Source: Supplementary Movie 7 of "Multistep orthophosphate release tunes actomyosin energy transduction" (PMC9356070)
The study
The authors ask how phosphate release from myosin relates to the powerstroke, the lever arm swing that generates force. They combine modelling, single-molecule fluorescence and high-speed atomic force microscopy (AFM) of purified proteins.

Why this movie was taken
It is one of the AFM recordings of rabbit skeletal muscle heavy meromyosin (HMM, two-headed myosin fragments) bound to actin filaments on a lipid bilayer on mica. The solution has 10 µM ADP and 10 µM para-aminoblebbistatin, a drug used to prolong the pre-powerstroke state; only some heads are expected to carry it. Glucose and hexokinase remove any ATP. Top row: a, AFM image; b, the image as a surface plot with isoline filter; c, the same with green lines, apparently the authors' actin axes and lever arm orientations. There are no fluorescent labels; colours render AFM height. "+" is the barbed end of actin. Below are still atomic models (F-actin, Myosin-ADP-BS) showing the measured angle θ. Frames are 0.15 s apart; the printed clock runs from 0.15 to 4.65 s. Scale bar probably 30 nm, as in the related figure.

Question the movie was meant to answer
What angle do the lever arms of actin-bound heads make with the filament in this condition, and does it stay the same or change over time?

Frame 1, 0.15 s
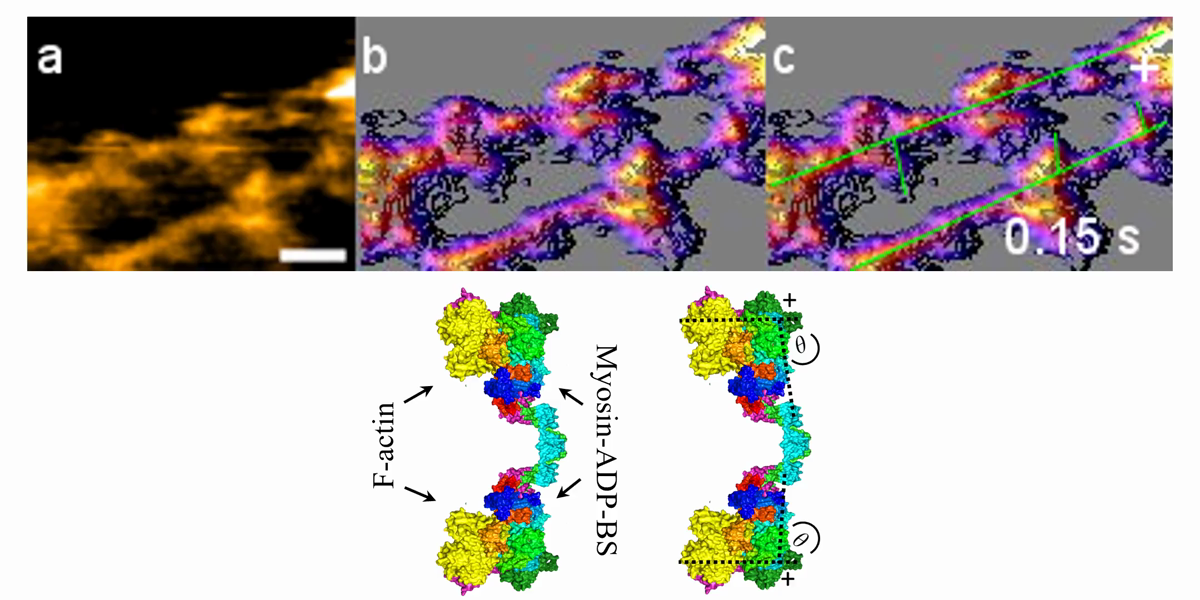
This system is the basic force-generating pair of muscle, purified: actin filaments and two-headed HMM resting on a lipid bilayer. Two actin filaments run roughly parallel, tens of nanometres apart, and taller knobs along and between them are most likely bound myosin heads, some reaching across the gap. The models suggest an HMM can bridge neighbouring filaments, one head on each.

In working muscle, a head carrying ADP and phosphate binds actin, and its lever arm swings toward the barbed end as force develops. How phosphate release is timed against that swing is the study's question. Here hexokinase and glucose remove ATP, so heads should not cycle, and those without drug should settle into a post-powerstroke ADP state. Para-aminoblebbistatin should hold some heads with the lever still up, though height cannot show which carry it.

At this moment, the three lever arms the authors marked, one on the upper filament and two on the lower, stand roughly across their filaments rather than strongly tilted toward the barbed end. That fits a pre-powerstroke-like posture, but the heads are blurred, and strain within a bridge could also hold a lever this way. Following frames can test whether these orientations persist; at 0.15 s per frame, a swing would probably appear only as before and after.

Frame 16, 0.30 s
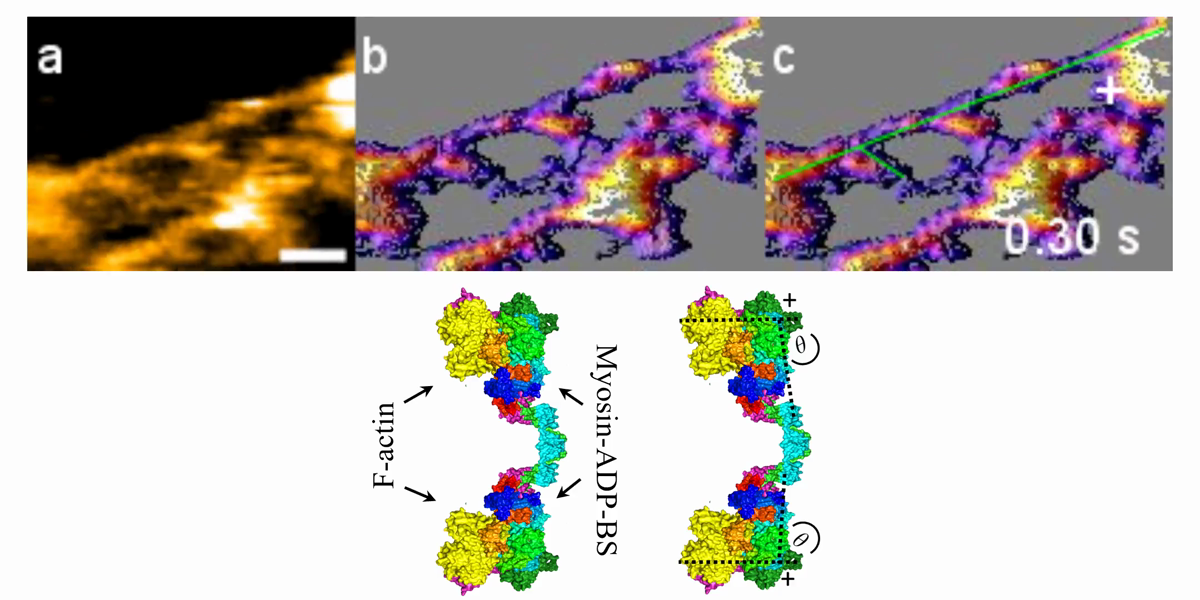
The marked head on the upper filament now holds its lever arm tilted toward the barbed end, roughly 55° from that direction, where the earlier trace stood nearly across the filament. This is the direction expected of a powerstroke, and the new posture resembles a post-powerstroke ADP head. If it is the same molecule, its strain or drug occupancy may have changed, letting the lever swing within one frame interval.

I would not call it a stroke yet. The traced base also lies about 10 nm nearer the pointed end while the lever's far end moved less, so the authors may be following a different head or placing the base differently. The filaments as a whole stay in place to within about 1 nm, so drift does not explain it.

On the lower filament, the protein cluster has become taller and broader, probably from heads crowding or lifting. Neither of its earlier levers is marked now, so their persistence cannot be judged.

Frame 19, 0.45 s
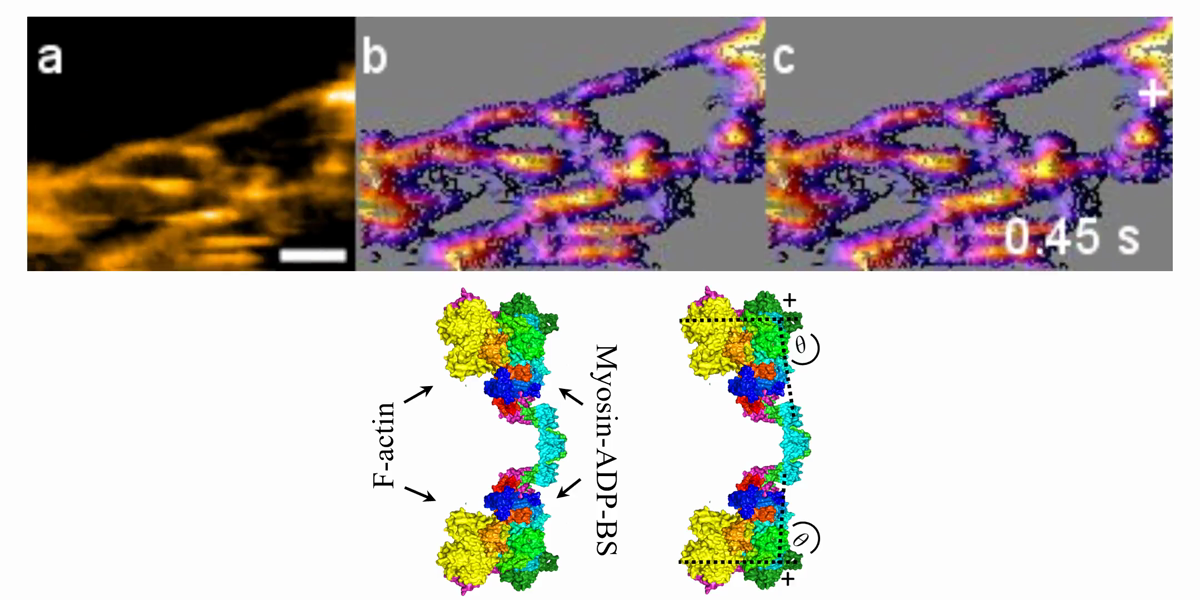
The tall cluster on the lower filament has loosened within one frame interval: it now resolves into a low ridge along the actin and a separate knob in the gap nearer the barbed end. With hexokinase removing ATP, ordinary ATP-driven detachment is unlikely, so weakly held heads, perhaps drug-bound ones, or unattached HMM parts probably swung or settled. This reversal makes my earlier suggestion of crowding less likely than transient lifting. Streaks beside the lower filament suggest loosely held protein moving while the tip scanned it, possibly pushed by it.

Both filaments keep roughly their courses and still appear cross-connected, so at least some attachments probably persist. An elongated, taller body now lies in the gap near where the tilted lever ended, but its link to that head is unclear. No lever is traced here, so this frame cannot show whether the tilt persisted or reversed.

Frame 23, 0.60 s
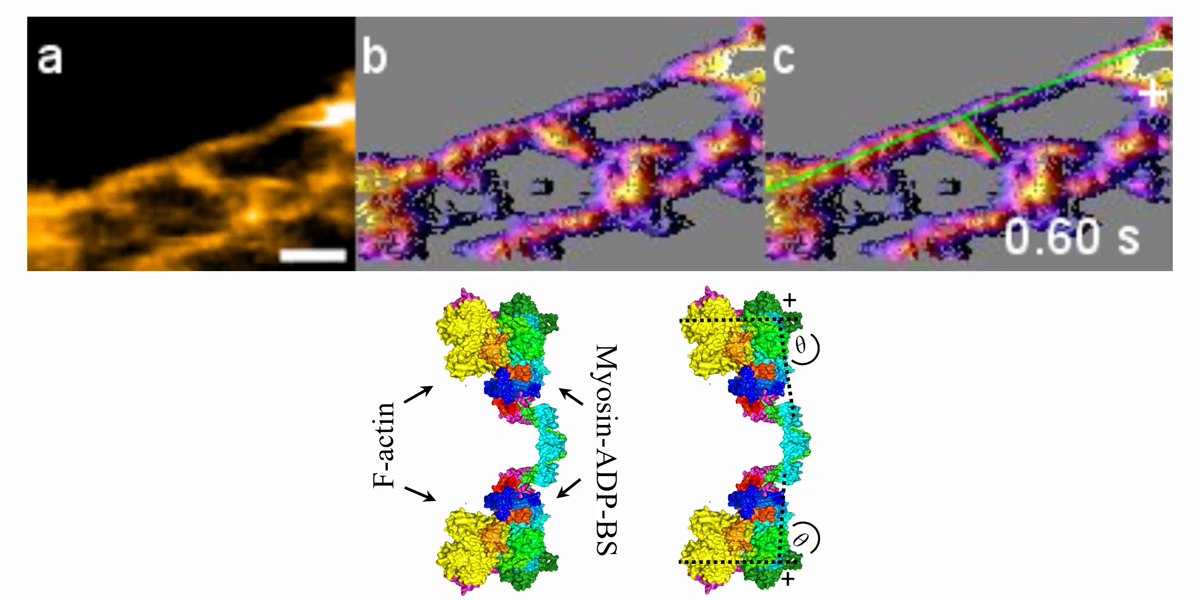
A myosin head on the upper filament projects into the gap with its lever arm leaning toward the barbed end, at roughly 70° to that direction. Both filaments have shifted sideways together by about 10 nm, probably drift; allowing for that, this head sits roughly 40 nm barbed-ward of the one traced at 0.30 s. It is therefore most likely a different head, and its angle does not show whether the earlier, more tilted lever (about 55°) held or returned. Heads on one filament can thus stand at different angles, which unequal drug occupancy, bridge strain or tracing error could produce.

The upper filament, bowed at 0.45 s, now runs straight, and the elongated body lying beneath the bow is gone. That body may have been a loosely held head or HMM that moved away, or part of the protein now forming the projection. The tall knob on the lower filament remains, and faint material links it to the projecting head, as expected if an HMM bridges the filaments. The streaks have also vanished, supporting transient, loosely held protein.

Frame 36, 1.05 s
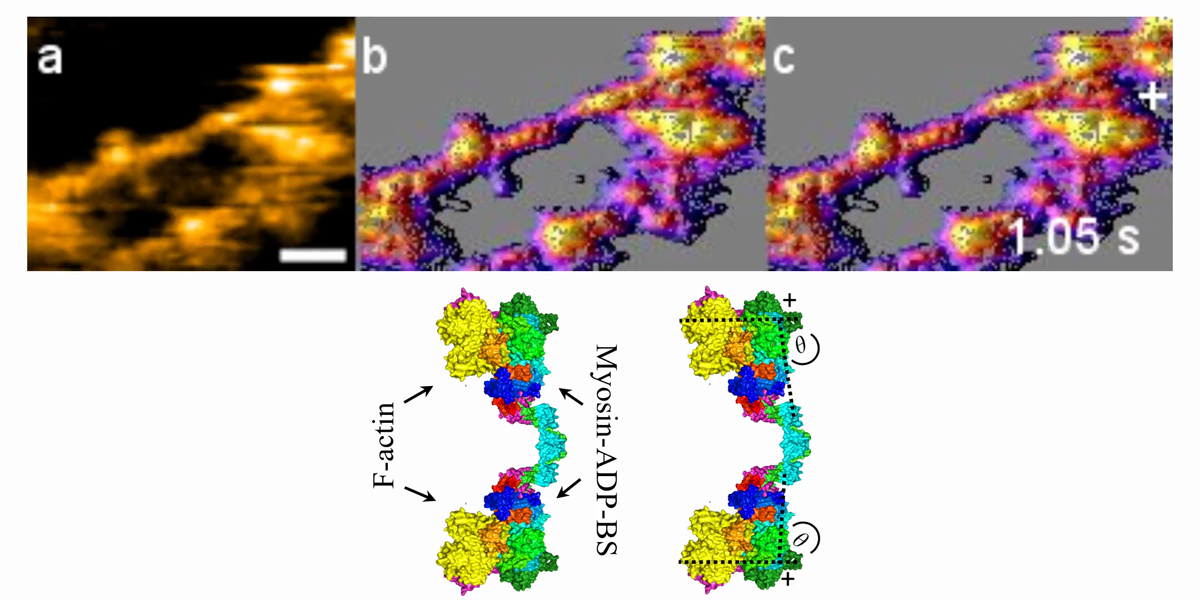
The bound heads keep their sites through 0.90 s while some levers change posture, then the whole actin-HMM network is disturbed. The upper filament's middle lever, at the 0.60 s site, stands at about 93° to the barbed direction at 0.75 s and about 80° at 0.90 s, after roughly 70°. A second upper lever is traced at about 80° at 0.75 s, at the pointed-side site that carried the 55° lean at 0.30 s. If that is the same head, its lean has been reversed without ATP, so it was not a lasting stroke; strain, drug binding or tracing could have raised it. On the lower filament, two successively marked levers lean about 65°, at the two sites traced at 70-80° in the first image.

By 1.05 s, the knobs, the head's stub and the gap between filaments have shifted together by roughly 30 nm toward the pointed ends. With ATP removed and both filaments moving alike, drift or tip drag is more likely than myosin-driven sliding. Streaking and taller protein near the barbed end suggest loosened attachments or newly entering material. An elongated body appeared in the gap at 0.90 s and vanished, probably mobile HMM. No lever is traced at 1.05 s.

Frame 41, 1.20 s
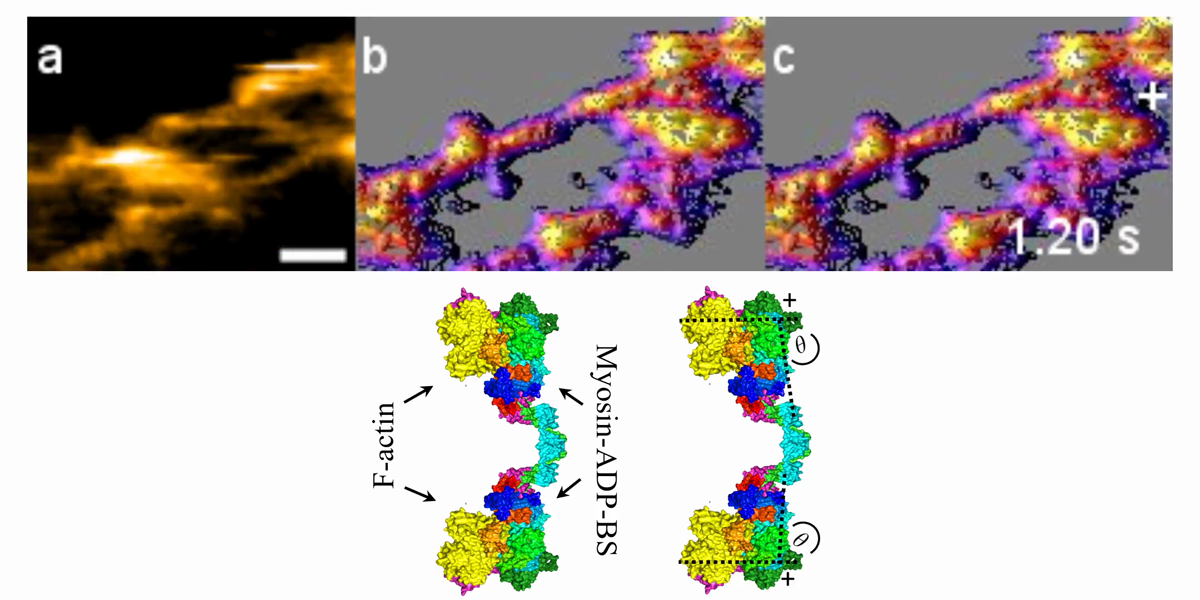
The actin-HMM network is rearranging as a whole, so this interval says little about lever arms. In the AFM image, a tall mass of protein now sits on the upper filament and spreads into the gap where the projecting head was. Nearer the barbed end, a new opening appears, bounded below by a thin, curved strand that is probably actin with little myosin on it. The lower filament's tall knob and a step in the upper filament both seem to lie some 15-25 nm farther toward the pointed ends, although these matches are tentative in so altered a scene.

The shared shift again suggests drift or tip drag, but the changed shape means that filaments also bent or bridges loosened. The mass could be HMM swept together or newly arrived; ATP-driven detachment remains unlikely.

The surface plots still show essentially the 1.05 s arrangement and disagree with the new image, so their apparently persistent head is not evidence of a steady posture. No lever is traced.

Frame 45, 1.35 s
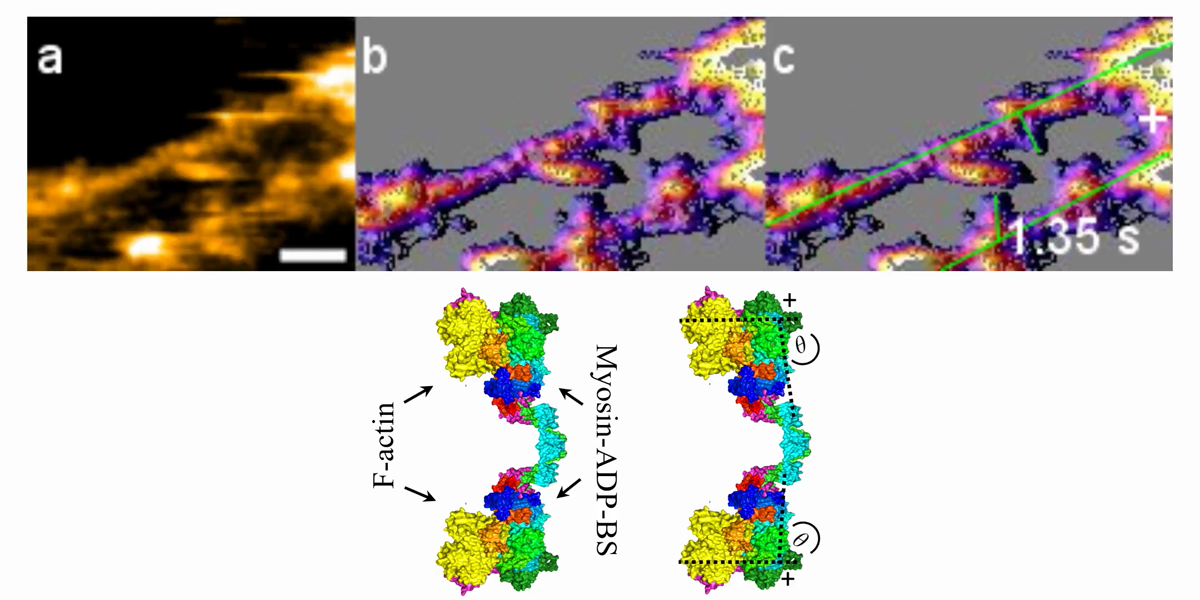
The actin-HMM network has regained its two-filament form within one frame interval, and two heads can again be traced. The tall mass that covered the upper filament is gone, leaving continuous actin with an elongated body, probably a head or HMM, projecting into the gap. That speed suggests a loosely held clump that was displaced or dispersed, not filament breakage. Where a thin strand ran at 1.20 s, the lower filament now carries a knobbed ridge, so HMM may have settled there, or the strand simply moved.

The upper lever stands near 90° to the barbed direction and the lower one leans to roughly 65-70°, close to the pair of postures seen before the disturbance. The heads may be different molecules, so this supports repeated postures, not one head holding its angle. Unequal drug occupancy or strain could explain the difference. Their traced ends remain roughly 20-25 nm apart, so they do not clearly belong to one bridging HMM.

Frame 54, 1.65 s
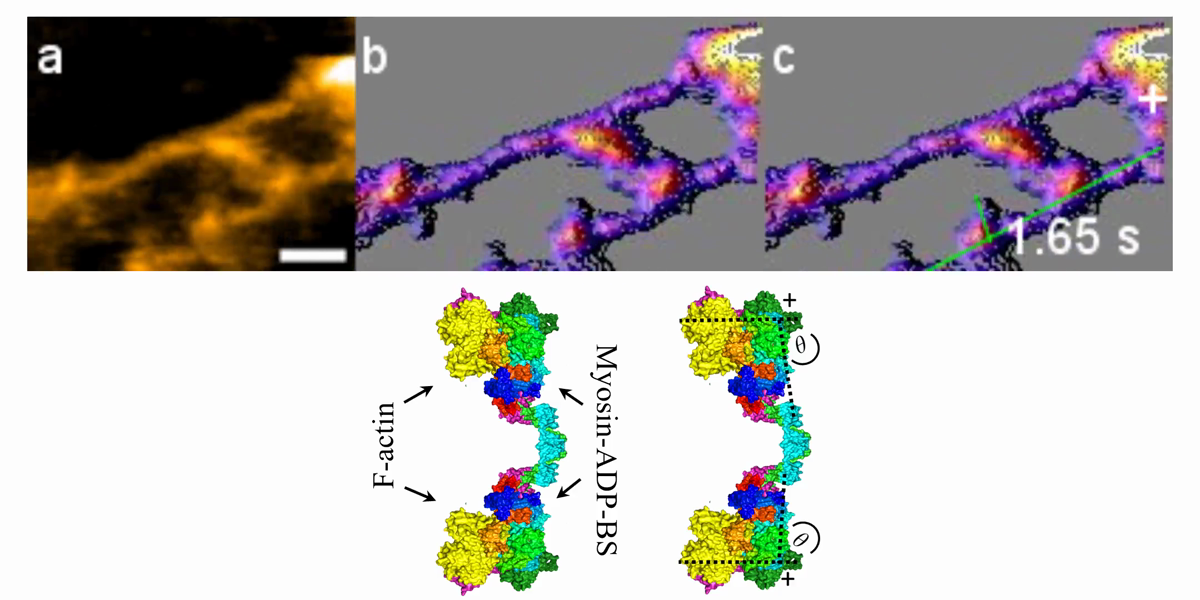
The lower filament keeps a head at nearly the same site while its lever arm changes lean, which looks more like wavering than a completed swing. Its traces lie roughly 65°, 50° and then 80° from the barbed direction, with the bases staying within about 10 nm. If this is one head, it tilts barbed-ward and then returns. Without ATP, the return is more likely thermal bending, strain or tracing error than a new powerstroke cycle.

The filaments also become cross-connected. At 1.50 s the upper actin looks almost bare and the body seen in the gap has gone. By 1.65 s a taller body slants from the upper filament toward the barbed end and meets a knob on the lower one. The roughly 30 nm link could be an HMM with a head on each filament, though two touching molecules would look similar. The authors trace no lever on it. Streaks and tall clumps have largely cleared, consistent with loosely held protein leaving or settling.

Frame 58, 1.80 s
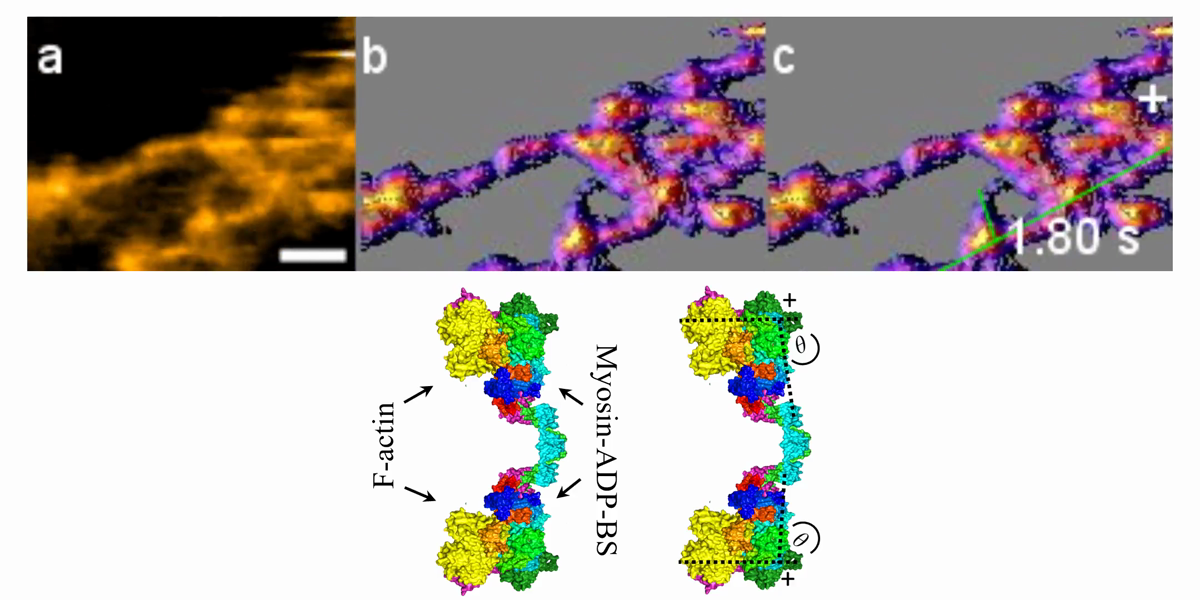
The marked head on the lower filament holds its posture while the network around it is disturbed. Its lever arm is still traced about 75-80° from the barbed direction, essentially the 1.65 s angle, and its base has moved only a few nanometres. If this is one head, it has settled for at least one interval in a fairly upright, pre-powerstroke-like posture. Bound drug could produce that, but so could strain: a thin strand now arches from near its lever end toward the cross-link, perhaps a partner head or tail.

The slanted link between filaments persists despite the upheaval beside it, as expected of a firmly attached bridge without ATP. Toward the barbed end, the tall mass has disappeared and the open space is crowded with several streaked ridges, with another knob beyond the lower filament. The mass probably spread, or new HMM arrived, with the tip dragging mobile protein. The clearing noted at 1.65 s was therefore only temporary.

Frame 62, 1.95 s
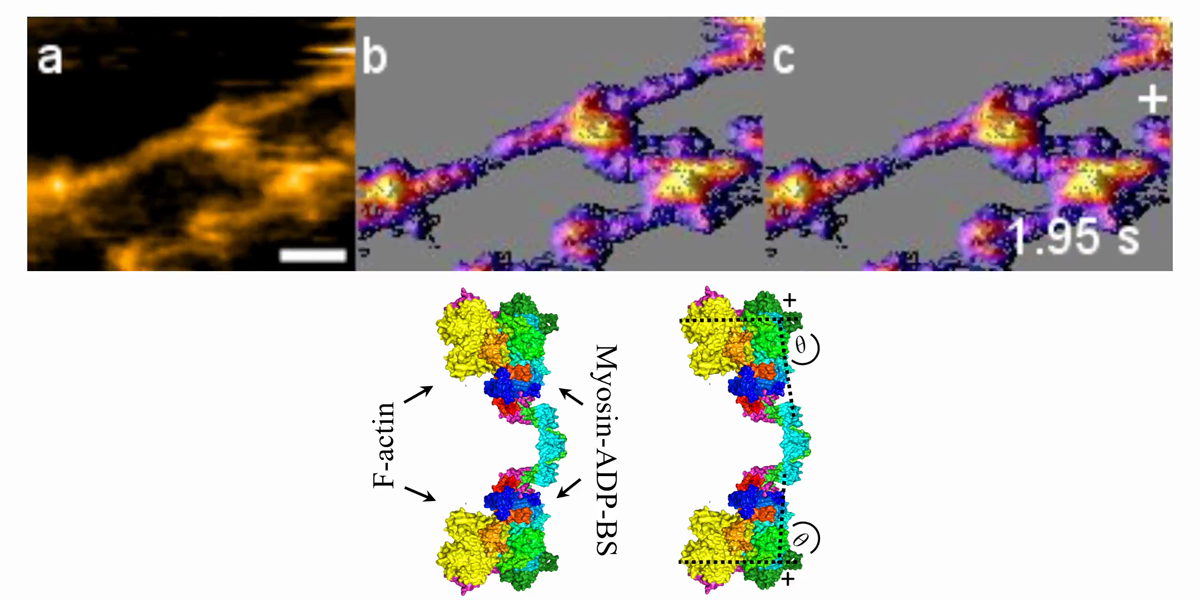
The bridge between the actin filaments appears to be thinning or letting go, while the crowd of protein toward the barbed end disperses. The slanted link has separated into two tall knobs, one on each filament, with only fainter material between them. The upper knob keeps its place, but the lower one now sits several nanometres farther toward the barbed end, as if the connection had stretched or one head had rebound. HMM joined through its flexible head-tail junction could stay attached while that junction lies too low to resolve, so full detachment is not shown. Either way, my reading of a firmly attached bridge was too strong.

The streaked ridges have collapsed within one frame interval to a single straight upper filament, supporting mobile HMM or filament motion under the tip. On the lower filament, the previously marked head's knob remains near its site but looks lower, and its upright projection and arching strand are gone. No lever is traced, so the head may have tilted, flattened or lost its partner.

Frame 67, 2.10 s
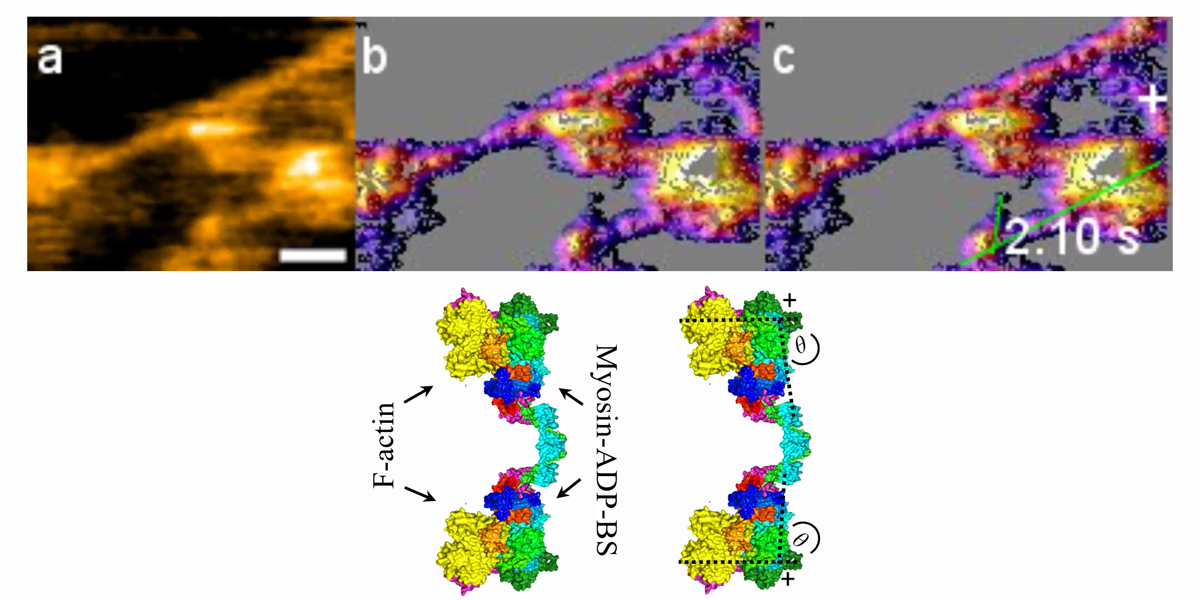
The marked site on the lower filament again carries a readable lever arm, now traced about 55° from the barbed direction, after roughly 75-80° at 1.80 s. The knob at its base is nearly where it was at 1.95 s, so this is plausibly the same head leaning barbed-ward. A similar lean around 1.5 s was followed by return, which favours flexing under strain or heat over a committed stroke, although late loss of drug or a redrawn actin axis could produce the same change.

The cross-link has filled in again: a broad slanted body joins the knob on the upper actin to a taller mass on the lower filament. My suggestion that the bridge was letting go therefore looks wrong; it probably flexed or lay too low, though new HMM could also have filled the gap. Upper knob and mass both shift several nanometres away from the marked head, suggesting that the link moved with its filaments. Streaks near the pointed end suggest protein loosened there.

